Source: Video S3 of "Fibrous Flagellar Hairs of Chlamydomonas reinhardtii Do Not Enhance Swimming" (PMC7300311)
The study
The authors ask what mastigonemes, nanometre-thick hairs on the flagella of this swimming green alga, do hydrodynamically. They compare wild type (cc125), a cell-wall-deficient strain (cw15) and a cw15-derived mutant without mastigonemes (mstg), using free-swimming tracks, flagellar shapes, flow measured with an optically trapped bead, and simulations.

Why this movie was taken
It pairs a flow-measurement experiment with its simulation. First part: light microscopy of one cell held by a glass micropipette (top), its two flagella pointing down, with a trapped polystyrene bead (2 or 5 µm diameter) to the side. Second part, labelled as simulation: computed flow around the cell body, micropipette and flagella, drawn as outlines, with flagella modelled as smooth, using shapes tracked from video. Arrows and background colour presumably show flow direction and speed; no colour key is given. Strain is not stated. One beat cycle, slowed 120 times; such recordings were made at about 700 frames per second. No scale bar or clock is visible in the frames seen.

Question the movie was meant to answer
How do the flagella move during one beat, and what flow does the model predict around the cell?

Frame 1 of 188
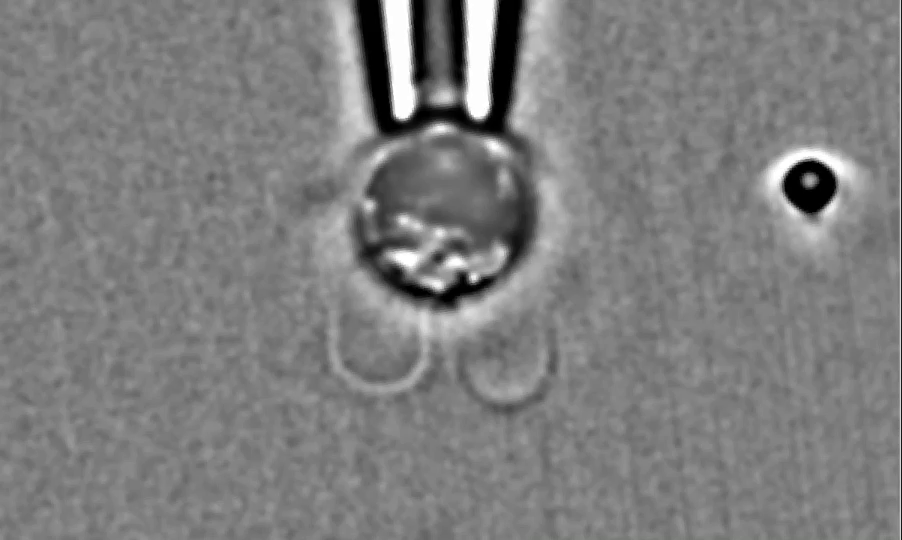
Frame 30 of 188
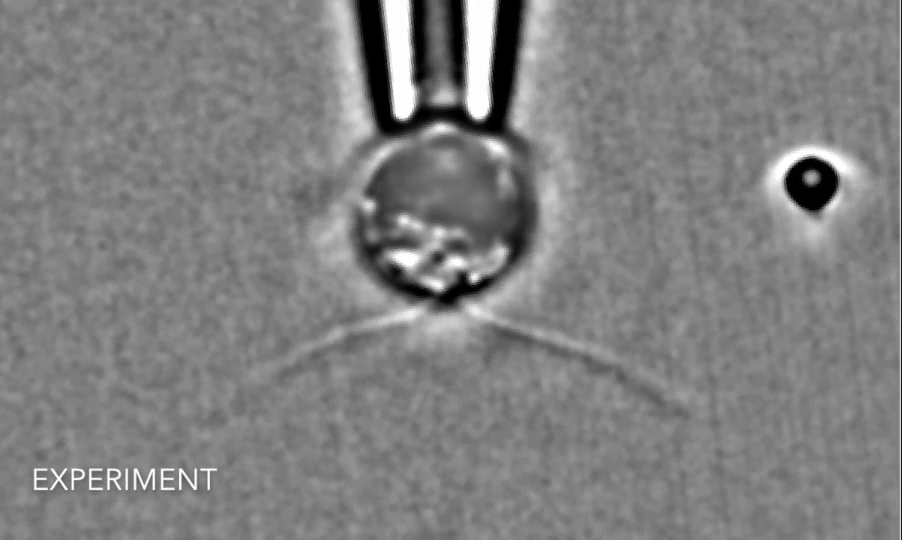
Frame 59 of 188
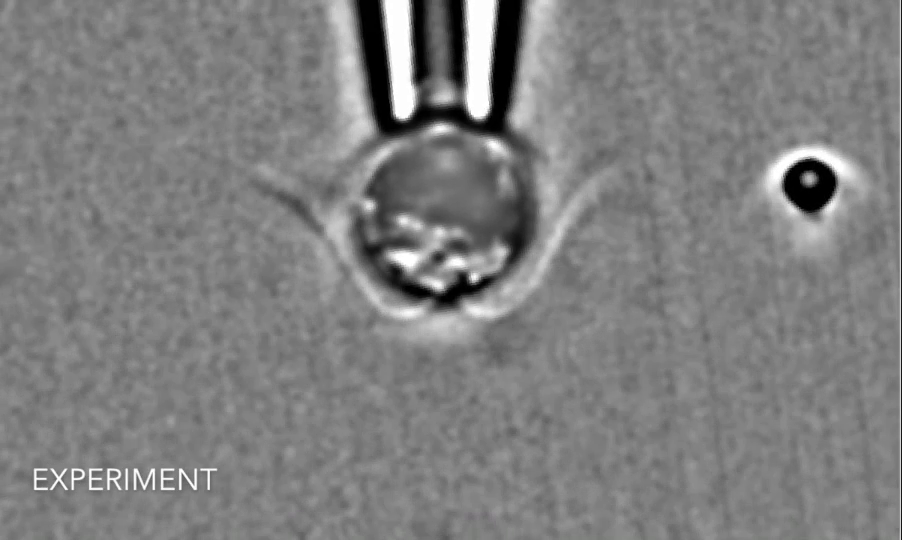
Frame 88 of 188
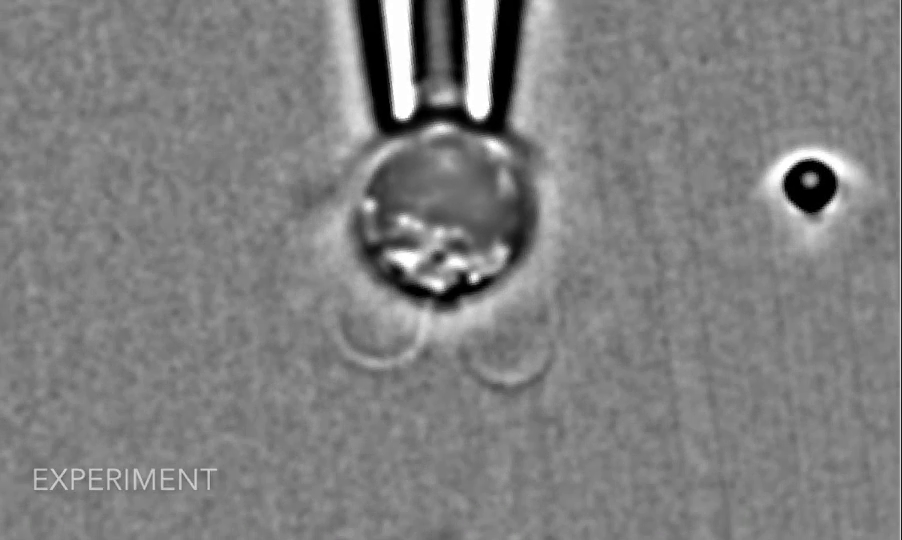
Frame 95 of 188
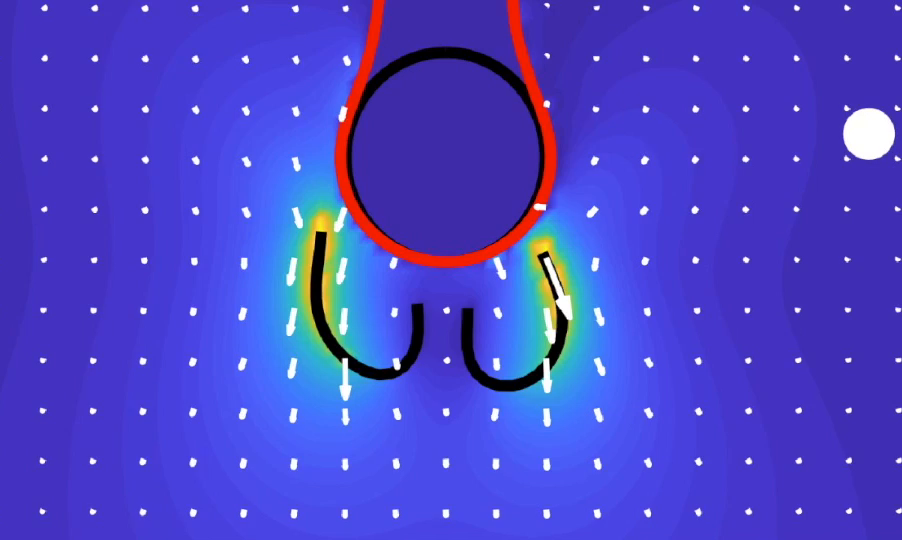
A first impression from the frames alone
Flagellar contrast flips between bright and dark in opposite ways on the two sides, suggesting out-of-plane, oppositely tilted beating. Seen: during recovery (frames 11-17, 70-86) the loop of the flagellum away from the bead is a bright line, while the front of the bead-side loop is faint or dark. Late in the power stroke (frames 49-70) this reverses: the outer shaft away from the bead is dark and the bead-side one stays bright. Established: in transmitted light, a thin filament usually reverses contrast as it passes through focus, and skewed beat planes are thought to contribute to this alga's spin about its swimming axis. Inference: each flagellum moves through the focal plane during the beat, and the two are tilted oppositely. If so, tracked planar shapes shorten some segments and misplace them in depth. The modelled shafts lie almost on the body outline, so real shafts may pass above or below it.

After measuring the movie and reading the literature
Two flagella beat in oppositely tilted planes
In one beat of one pipette-held Chlamydomonas cell, each flagellum changes from a bright to a dark line, or the reverse, between positions ahead of and behind its base, and the two do so oppositely; this best fits beat planes tilted in opposite directions through focus, a three-dimensional beat already demonstrated in 2021.

The tests that would settle this, refocusing on the flagella or viewing the cell from above, cannot be run on the movie, and no second held cell is available. What follows is one beat of one cell in ten distinct images.

Chlamydomonas swims a breaststroke usually drawn, tracked and modelled as flat. The first reader noticed that the two flagella change between bright and dark lines in opposite ways, and proposed oppositely tilted beats.

The observation is real. Ahead of its base the flagellum away from the bead is bright, while the bead-side one is mainly dark, often with a bright edge. Behind the base this reverses. Grouped by flagellum, image and zone, 21 of 22 groups fit; the exception is the bead-side flagellum near its base in image 8. The count is unchanged with or without background subtraction and with shifted tracing. An earlier tracer was less stable and was dropped.

The pattern narrows the cause. A rolled cell would make one flagellum brighter throughout; a pitched cell would change both alike. Neither predicts left-out images (R2 0.08 and -0.02), whereas the product of side and height does (0.65). Slanted lighting was the serious rival, because the bead's image is lopsided and orientation has a small measurable effect. But segments of the same orientation take opposite signs depending on side and position. A saddle-shaped lens aberration is contrived but not excluded. Another movie of the paper shows a cell body inverting from bright to dark through focus; that a flagellum does the same is established optics, not shown here. The inference, about 87% likely, is that in this cell each beat plane is tilted through focus, with opposite tilts. The switch near the flagellar base is what hinged, tilted planes should give. No angle or handedness can be read. The other two movies show tilting swimmers and cannot serve as repeats.

The source paper does not report this in the text read or searched, its six figures or its supplements. It concerns flagellar hairs; its modelled in-plane flow matches measurement to about 15% of amplitude, so the tilt does not visibly threaten its conclusion.

The biology is already known. In 2021 Cortese and Wan filmed six held cells from above, showed the tips moving oppositely out of plane in each power stroke and back in recovery, estimated about 17 degrees of tilt, and argued that this makes the cell spin. What is left is modest: an ordinary side view carries the sign of that tilt, if calibration and more cells bear it out.

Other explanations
(a) Orientation-dependent relief (oblique or comatic light). For: the bead has a bright cap above and tapers below; shafts leaning one way are often dark; orientation has a small non-zero term (sin2theta -0.14, interval -0.24 to -0.06) and with side gives R2 0.26. Against: at matched orientation the sign follows side and position: '\' left-forward +.76, left-back -.56, right-forward -.58; '/' left-forward +.80, right-forward -.40, right-back +.69; horizontal +.79, -.60, -.44, +.72. It probably causes the bright/dark pairing. As main cause: about 5%.
(b) Body halo or the fixed smudge at left. For: image 8, the exception, is near the body. Against: same count with and without background subtraction, and the pattern remains beyond 150 and 180 px. About 2%.
(c) Cell simply rolled or pitched on the pipette. Predicts a constant left-right difference or the same change on both sides; neither fits. About 2%.
(d) Spatially varying aberration or field focus. A flat tilt gives no saddle; a saddle-shaped aberration centred on the flagellar base would fit, and cannot be excluded because no other thin object moves through the field. About 4%.
(e) Compression, splice or display artefact. Repeats are plain duplicates; the rule holds under three kinds of background treatment. Negligible.

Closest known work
PMC7617974, Cortese & Wan, PRL 2021 (opened): nearest. Same: pipette-held C. reinhardtii, persistent non-planar beat, tips moving in opposite out-of-plane directions and reversing in recovery, modelled as opposite tilts of about 0.3 rad, said to cause axial rotation; N = 6 cells. It cites an earlier manual-tracing study that detected a possible out-of-plane component. Differs: viewed from above at 3000 frames/s with an angle measured; here only the sign is read from focus contrast in the usual side view, in one cell. Left as new: only that side-view readout.
PMC11098555, Wei et al. 2024, tracked shapes (opened at search words only): no non-planar beat found in those passages.
PMC3973360, pipette-held cells, tracked waveforms (listing only). PMC8249298, holographic 3D sperm beat, and PMC6737910, multifocal 3D flagella of other organisms (listings only).

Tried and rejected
First tracer used unequal even/odd filters, locked onto line edges and gave near-zero even contrast; discarded. Second tracer changed sign with background subtraction on paired lines and near the body (image 5 both sides, image 6 left middle, image 7 left, image 8 right proximal and left middle, image 10 right); replaced by the bright-against-dark index, whose sign count does not change with background treatment or tracing jitter. Rejected as sole causes: side-only, pitch-only, orientation-only and halo models. mmc3 tried as a repeat: body tilt changes too much. Handedness and absolute angle not attempted: focus direction and image mirroring are unknown.

